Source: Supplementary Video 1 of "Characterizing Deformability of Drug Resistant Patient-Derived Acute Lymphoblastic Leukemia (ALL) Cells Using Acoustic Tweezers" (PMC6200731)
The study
The authors use single beam acoustic tweezers (a focused 30 MHz ultrasound transducer) to apply acoustic radiation force to single suspended pre-B ALL cells from patients, and compare untreated cells with cells surviving 7 days of vincristine, dexamethasone and L-asparaginase.

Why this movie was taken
It is the untreated control example for patient case LAX56. The cells were cultured for 7 days with OP9 mouse stromal cells without drug, then harvested and suspended in buffered saline with 2% serum. Single panel, transmitted-light greyscale on an inverted microscope (10X objective), no fluorescent marker. A red arrow points to one cell. Printed labels give the signal generator voltage and the acoustic pressure, from 0 mV (0 MPa) to 70 mV (0.855 MPa); the experiment used 10 mV steps. No clock is printed and the real time between images is not stated. Scale bar 15 µm.

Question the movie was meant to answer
Does the outline or projected area of an untreated cell change as the acoustic pressure is varied, and if so, how and by how much?

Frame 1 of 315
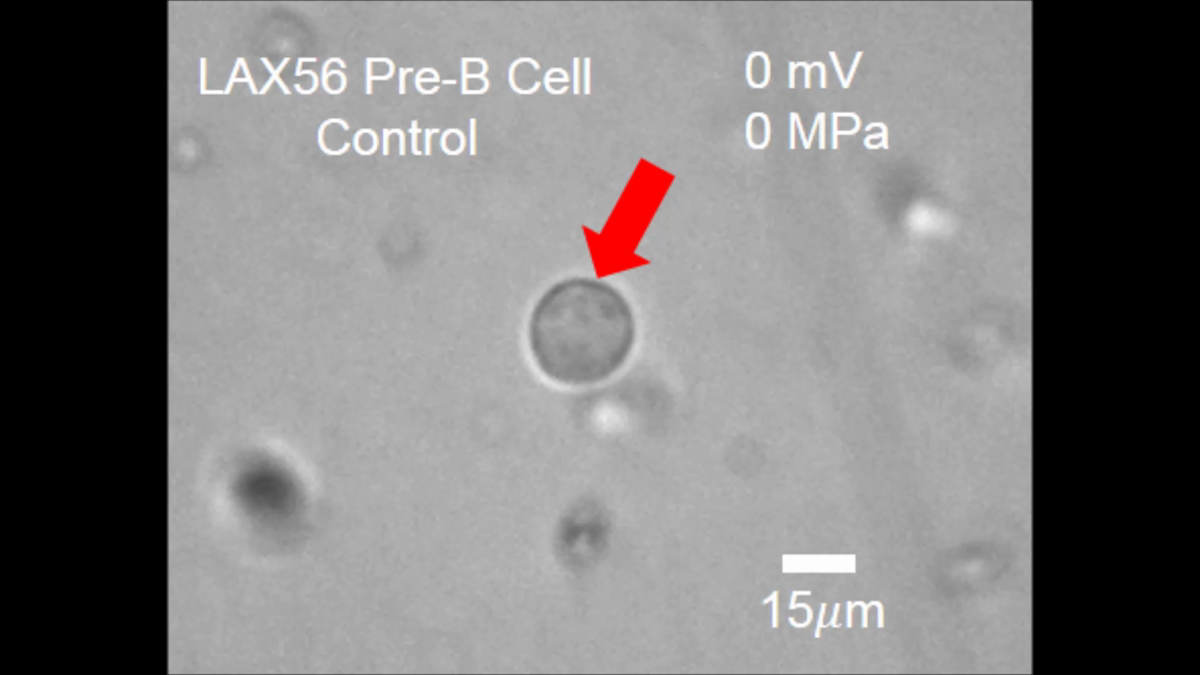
The target is a single leukaemic B-cell precursor, resting at zero pressure as a nearly round body. Off the stroma, with no adhesions to stretch it, a suspended lymphoblast rounds up because tension in its cortex, a thin actomyosin shell linked to the plasma membrane, minimises surface area. Lymphoblasts typically have a large nucleus with only a thin rim of cytoplasm, so cortex, membrane reserve (folds and microvilli) and nucleus should together set how far the cell yields. Here the smooth, unbroken margin, only a few percent wider in one direction than another and without blebs or a uropod, fits an intact cell under nearly even tension; the faint interior mottling is probably chromatin and organelles, though unstained optics cannot separate them.

By the printed bar the cell is about 22 µm across at its outer edge, large for a lymphoblast, so relative area is the safer measure. The blurred bodies around it are probably other cells or debris at other depths, one lying close beside it.

Focused ultrasound will push on this cell without contact. If the cortex and nucleus are compliant, the projected outline should change as pressure rises; if stiff, it should barely change. This untreated cell gives one example of the baseline against which drug survivors are compared. Roundness alone does not reveal stiffness, since soft and stiff cells both round up.

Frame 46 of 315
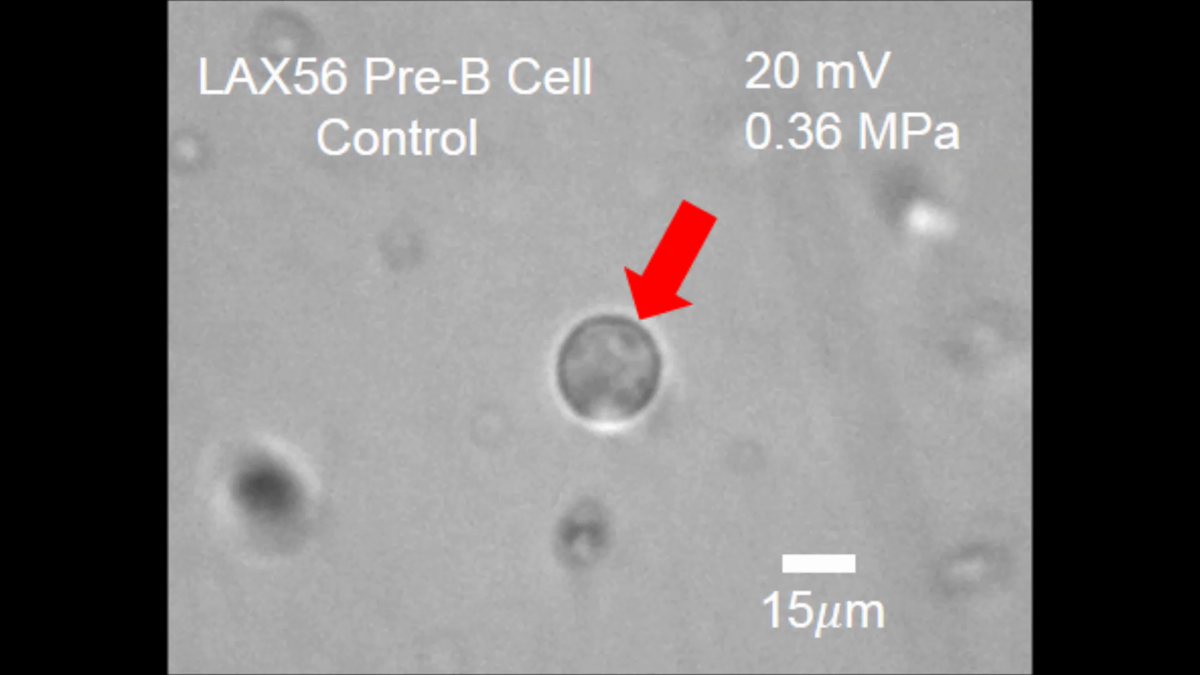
The cell has answered the ultrasound mainly by moving as a whole rather than by yielding. With pressure at 0.36 MPa, two 10 mV steps above rest, it sits about 9 to 10 µm from its resting place, while the surrounding bodies have stayed put, so bulk flow or stage drift is unlikely. The probable cause is the lateral radiation force of the focused beam, which in similar single-beam set-ups draws a cell toward the beam axis (PMC9046201); the ease of movement fits a lymphoblast with no firm adhesion to the surface.

The cell's outline remains nearly circular and its diameter is still about 22 µm, at most about 1% wider, which is within measurement error. At this pressure, cortical tension and the nucleus apparently still balance most of the acoustic load, or any strain is too small to resolve or lies along the viewing axis. The bright patch at one edge coincides with the stationary neighbour the cell now overlaps, so it is not a bleb. The stronger interior mottling could reflect rotation or a slight change in depth, and does not show internal remodelling.

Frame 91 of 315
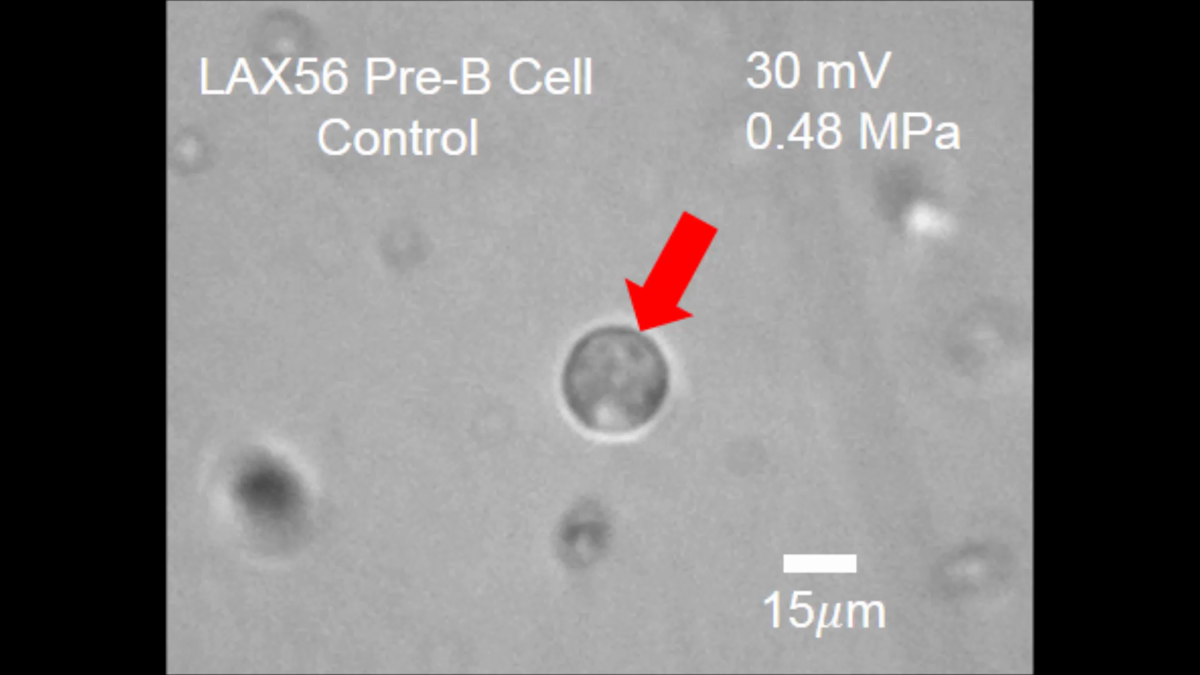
The cell still answers rising pressure mainly by being carried, with at most a first hint of deformation. At 0.48 MPa it has shifted about another 2.5 to 3 µm while the bodies around it keep their places, as expected if the stronger beam is drawing an unattached lymphoblast closer to its axis. Radiation force generally scales with pressure squared, so this step should raise the load about 1.8-fold if the cell's position in the beam were unchanged.

Its outline remains nearly circular, but the diameter now reads about 2% wider than at rest, or roughly 4% more area. That is only just beyond edge-measurement error, so slight yielding is possible but not yet secure. Cortical tension, membrane reserve and the nucleus are probably still limiting visible strain, and part of any flattening along the viewing axis could be hidden.

The bright patch has stayed almost fixed in the field as the cell moved across it and now lies farther inside its outline, supporting the overlapping-neighbour reading over a bleb or organelle.

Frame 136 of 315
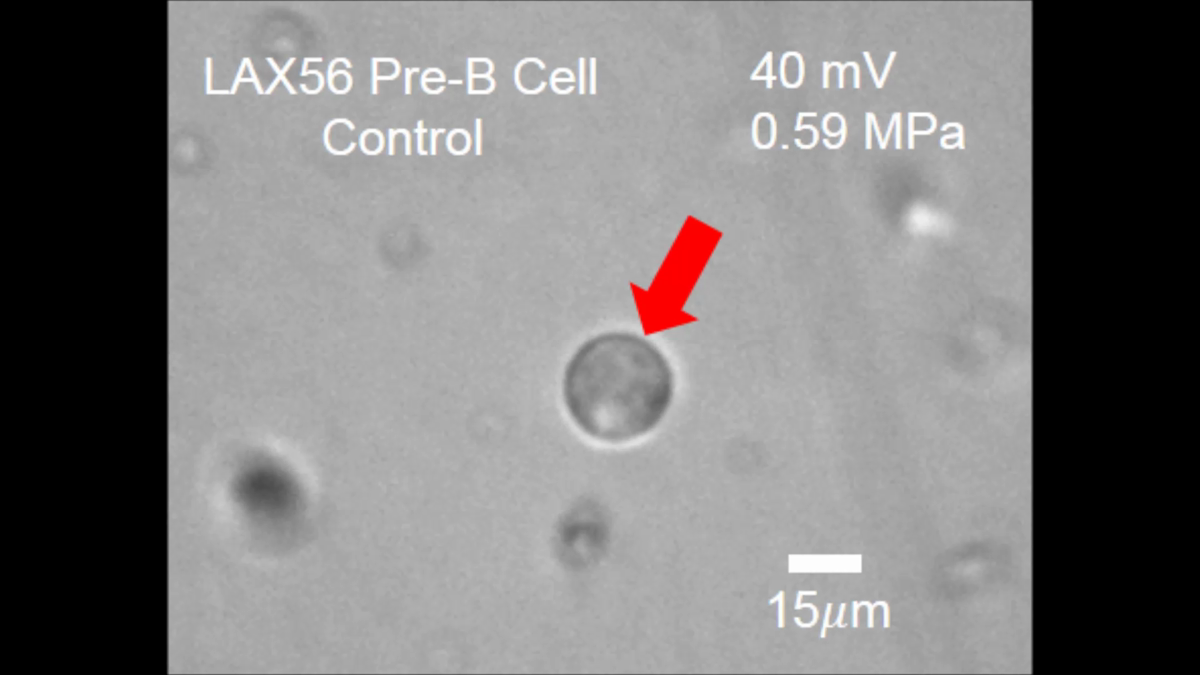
The cell is settling toward the trap centre and is probably now spreading slightly under load. At 0.59 MPa it has moved only about 1.5 µm more, after roughly 9 to 10 and then 2.5 to 3 µm, while the bodies around it stay put. Shrinking steps under a stronger beam fit a cell nearing the beam axis, where the lateral force falls toward zero, though the first shift covered two voltage steps and the time allowed at each is unknown.

By pressure squared, the load scale has risen about 1.5-fold. The outline is now about 3% wider than at rest, or roughly 6% more area, which exceeds edge error. In-plane widening of a nearly circular outline would fit flattening along the beam, with membrane folds supplying the extra surface; a small change in the cell's depth could contribute. The margin stays bleb-free, with no sign of the membrane detaching from the cortex, so cortical tension and the nucleus probably still limit the strain.

The fainter interior mottling could be slight rotation or a change in depth. The bright patch has kept its place in the field while the cell slid over it, again favouring an overlapping neighbour.

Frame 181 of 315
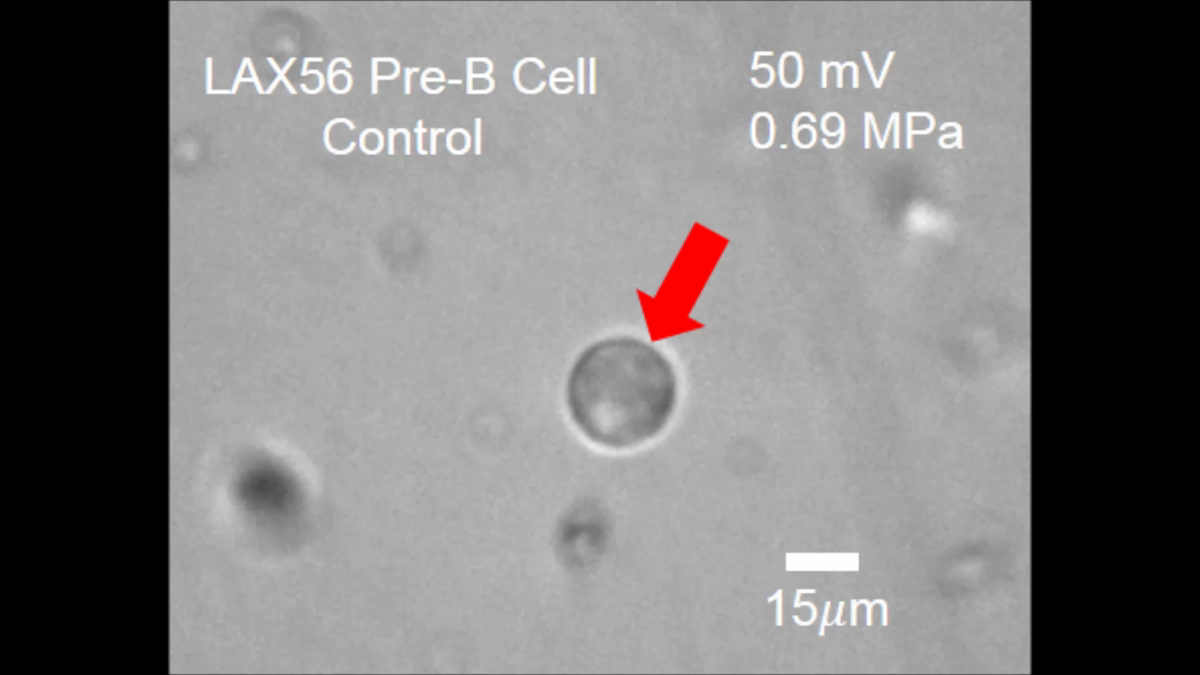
The cell widens a little more as the load rises again, while the beam draws it only slightly farther. At 0.69 MPa it has moved about 1.4 µm, similar to or a little less than the last step, and the surrounding bodies have not followed. This still fits an unattached lymphoblast nearing the beam axis.

By pressure squared, the load scale is up about 1.4-fold, and roughly 3.7-fold since 0.36 MPa. The diameter has grown by less than 1% in this step, within error on its own, but is now about 3.5 to 4% wider than at rest, or 7 to 9% more area. The margin has no bleb or marked elongation, so the cell probably spreads fairly evenly as it flattens along the viewing axis, with cortex, membrane reserve and nucleus sharing the load; the flattening itself is not visible from this angle.

The bright patch has not followed the cell: it stays within about half a micrometre of its last place while the cell slides across it. This supports a stationary body overlapping the cell at another depth over an internal feature.

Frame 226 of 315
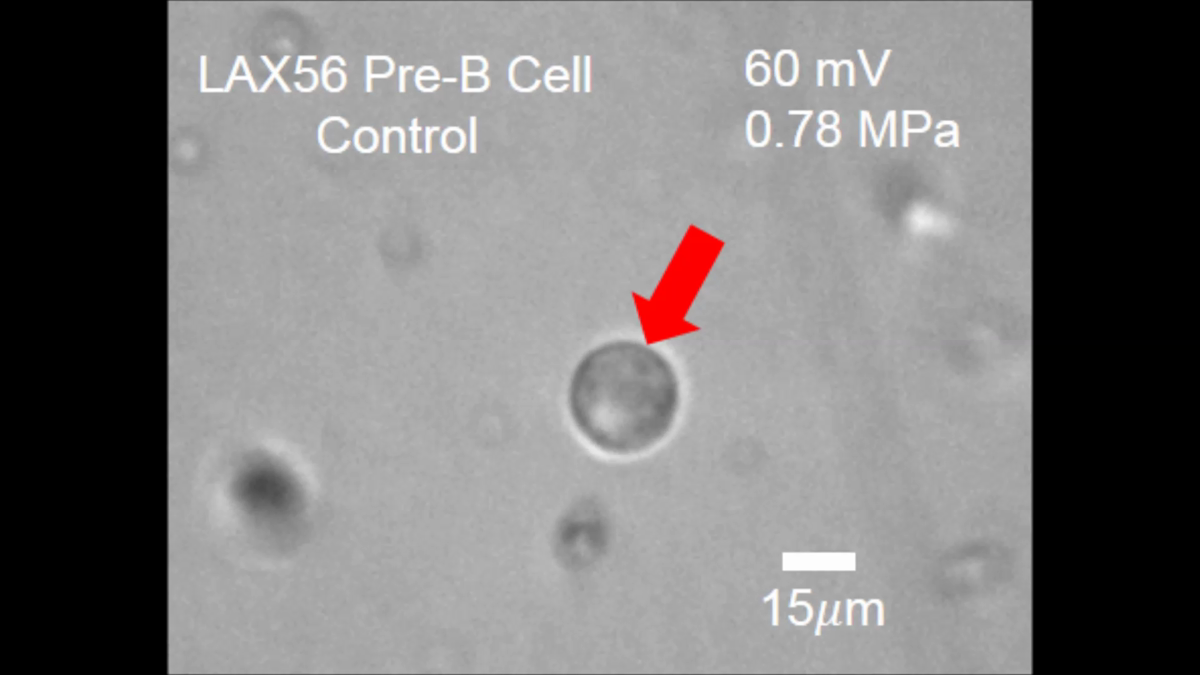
The cell keeps yielding in small increments: its outline has grown by about another 1% in diameter, reaching nearly 23 µm against about 22 µm at rest. By pressure squared, the load scale at 0.78 MPa is about 1.3-fold higher, and about 4.7-fold that at 0.36 MPa. The cumulative widening is about 4.5 to 5% in diameter, or 9 to 10% in projected area, well beyond edge error and continuous with the earlier steps rather than a sudden onset. It probably reflects flattening along the beam with outward spreading, as the cortex bends and membrane folds supply extra surface. The surrounding bodies keep the same spacing and sharpness, so a change of magnification or microscope focus is unlikely, though a change in the cell's own depth is not excluded. The smooth, bleb-free margin gives no sign of rupture or cortical detachment.

The cell has also moved about 1 µm further while its neighbours stayed put, consistent with approach to the beam axis. The bright patch still holds its place in the field, as a stationary body overlapped by the cell would.

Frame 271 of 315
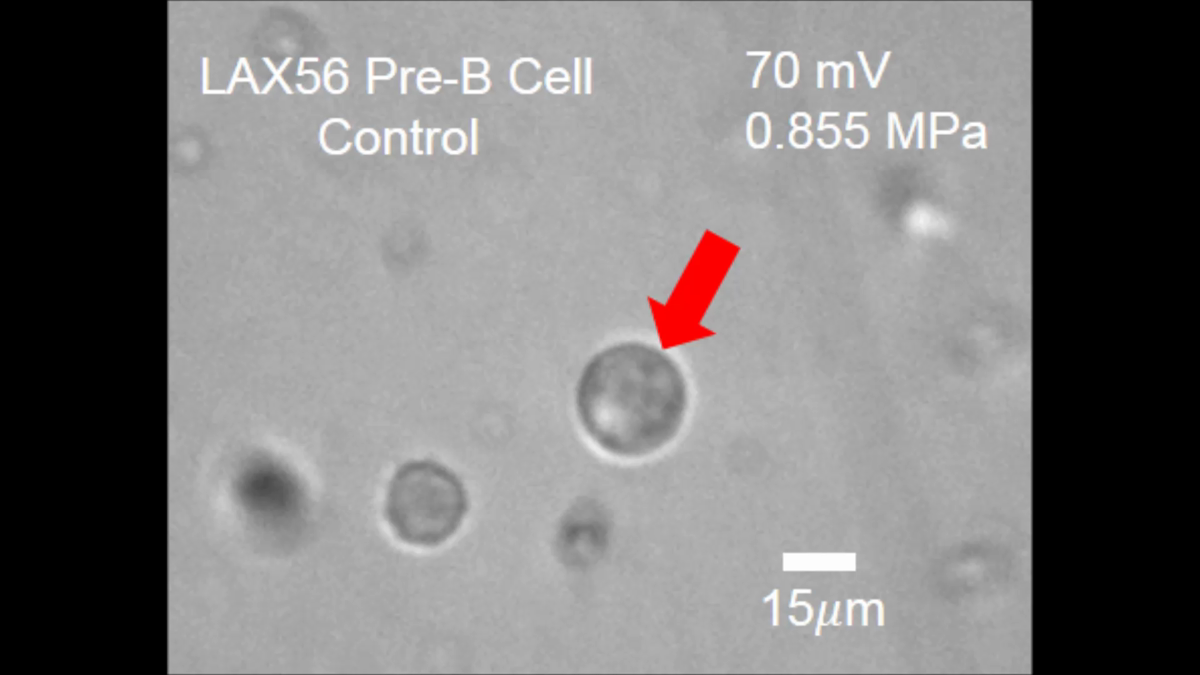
At the highest pressure the target cell widens slightly again and changes direction. At 0.855 MPa the load scale is about 1.2-fold higher by pressure squared, and the diameter has grown by about another 1% to 23 µm. That step alone is near error, but it continues the trend: the outline is now 5 to 6% wider than at rest, or 11 to 12% larger in area. The margin is still smooth and bleb-free, so the yielding is small in projection, probably limited by cortical tension and the nucleus, though most of the flattening along the viewing axis would be hidden.

The cell has moved about 1.5 µm, slightly more than last time and turned by some 35 to 40° from its earlier heading, which weakens a reading of steady slowdown toward a fixed beam axis. The bright patch barely moved, again favouring an overlapped body at another depth.

A second, sharply outlined round cell, about 17 µm across, has appeared in the focal plane some 48 µm away. Acoustic attraction, streaming, settling or drift could have carried it there. It does not touch the target, so contact cannot explain the target's shape, and the target's latest shift is away from it.

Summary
The target is an untreated leukaemic pre-B cell, probably held round in suspension by cortical tension, with membrane reserve and a large nucleus likely also limiting how far it yields. Focused ultrasound loads it without contact. No clock is printed, and each pressure is shown as one held still, so nothing is seen between steps. At zero pressure (frame 1) the cell was smooth, nearly circular and about 22 µm across. By 0.36 MPa (frame 46), the first pressure shown, it had shifted 9 to 10 µm while surrounding bodies stayed put, as expected for an unattached cell drawn by lateral radiation force. Shifts of about 2.6, 1.5, 1.4 and 1.1 µm followed through 0.78 MPa (frame 226), then about 1.5 µm in a new direction, putting it about 17 µm from rest by 0.855 MPa (frame 271).

As it moved, its outline widened gradually: about 2% in diameter at 0.48 MPa (frame 91), 3% at 0.59 MPa (frame 136) and 5 to 6% at 0.855 MPa. The margin stayed smooth and bleb-free, giving no sign of cortical detachment or rupture. The bright patch inside its outline is best explained by a stationary neighbour it came to overlap.

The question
Answered for this cell. The outline enlarged modestly at every pressure shown while staying nearly circular. Against frame 1, projected area increased by roughly 2% at 0.36 MPa, 4% at 0.48, 6% at 0.59, 7 to 9% at 0.69, 9 to 10% at 0.78 and 11 to 12% at 0.855 MPa, each uncertain by about 2 percentage points. Slight yielding is likely, probably flattening along the beam with outward spreading, as other single-beam work models it (PMC9046201). The background keeps its spacing and sharpness, so magnification or microscope focus is an unlikely cause; a change in the cell's own depth could contribute. Pressure is never released, so elastic recovery is untested. In the companion example of a treated LAX56 cell (Supplementary Video 2), the outline appears to widen by about 20% in diameter, but its edge fades as it does so, and one cell of each kind cannot establish a difference between groups.

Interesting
First, the area gain grew roughly in proportion to pressure squared, about 15 to 18% per MPa² throughout, as expected if radiation force drives a small, nearly elastic strain. Confidence is moderate, since voltage and position rose together; stepping pressure down again would test it. Whether the widening is even is unresolved: the cell was already 3 to 5% out of round at rest and is no more so at the end.

Second, between frames 226 and 271 the target turned, moving away from the newly arrived cell. This weakens a simple approach to a fixed beam axis and gives no support to mutual attraction. Streaming or transducer repositioning could explain it. The turn is fairly clear, its cause unknown; tracer beads and a recorded beam position would help.

Third, the second cell is about 17 µm across against the target's 22 µm at rest. Cell-cycle stage, swelling or cell type could account for this, and size alone alters acoustic force. The difference is clear, its cause is not; DNA content, CD19 and viability staining, with size-matched deformation measurements, would test it.

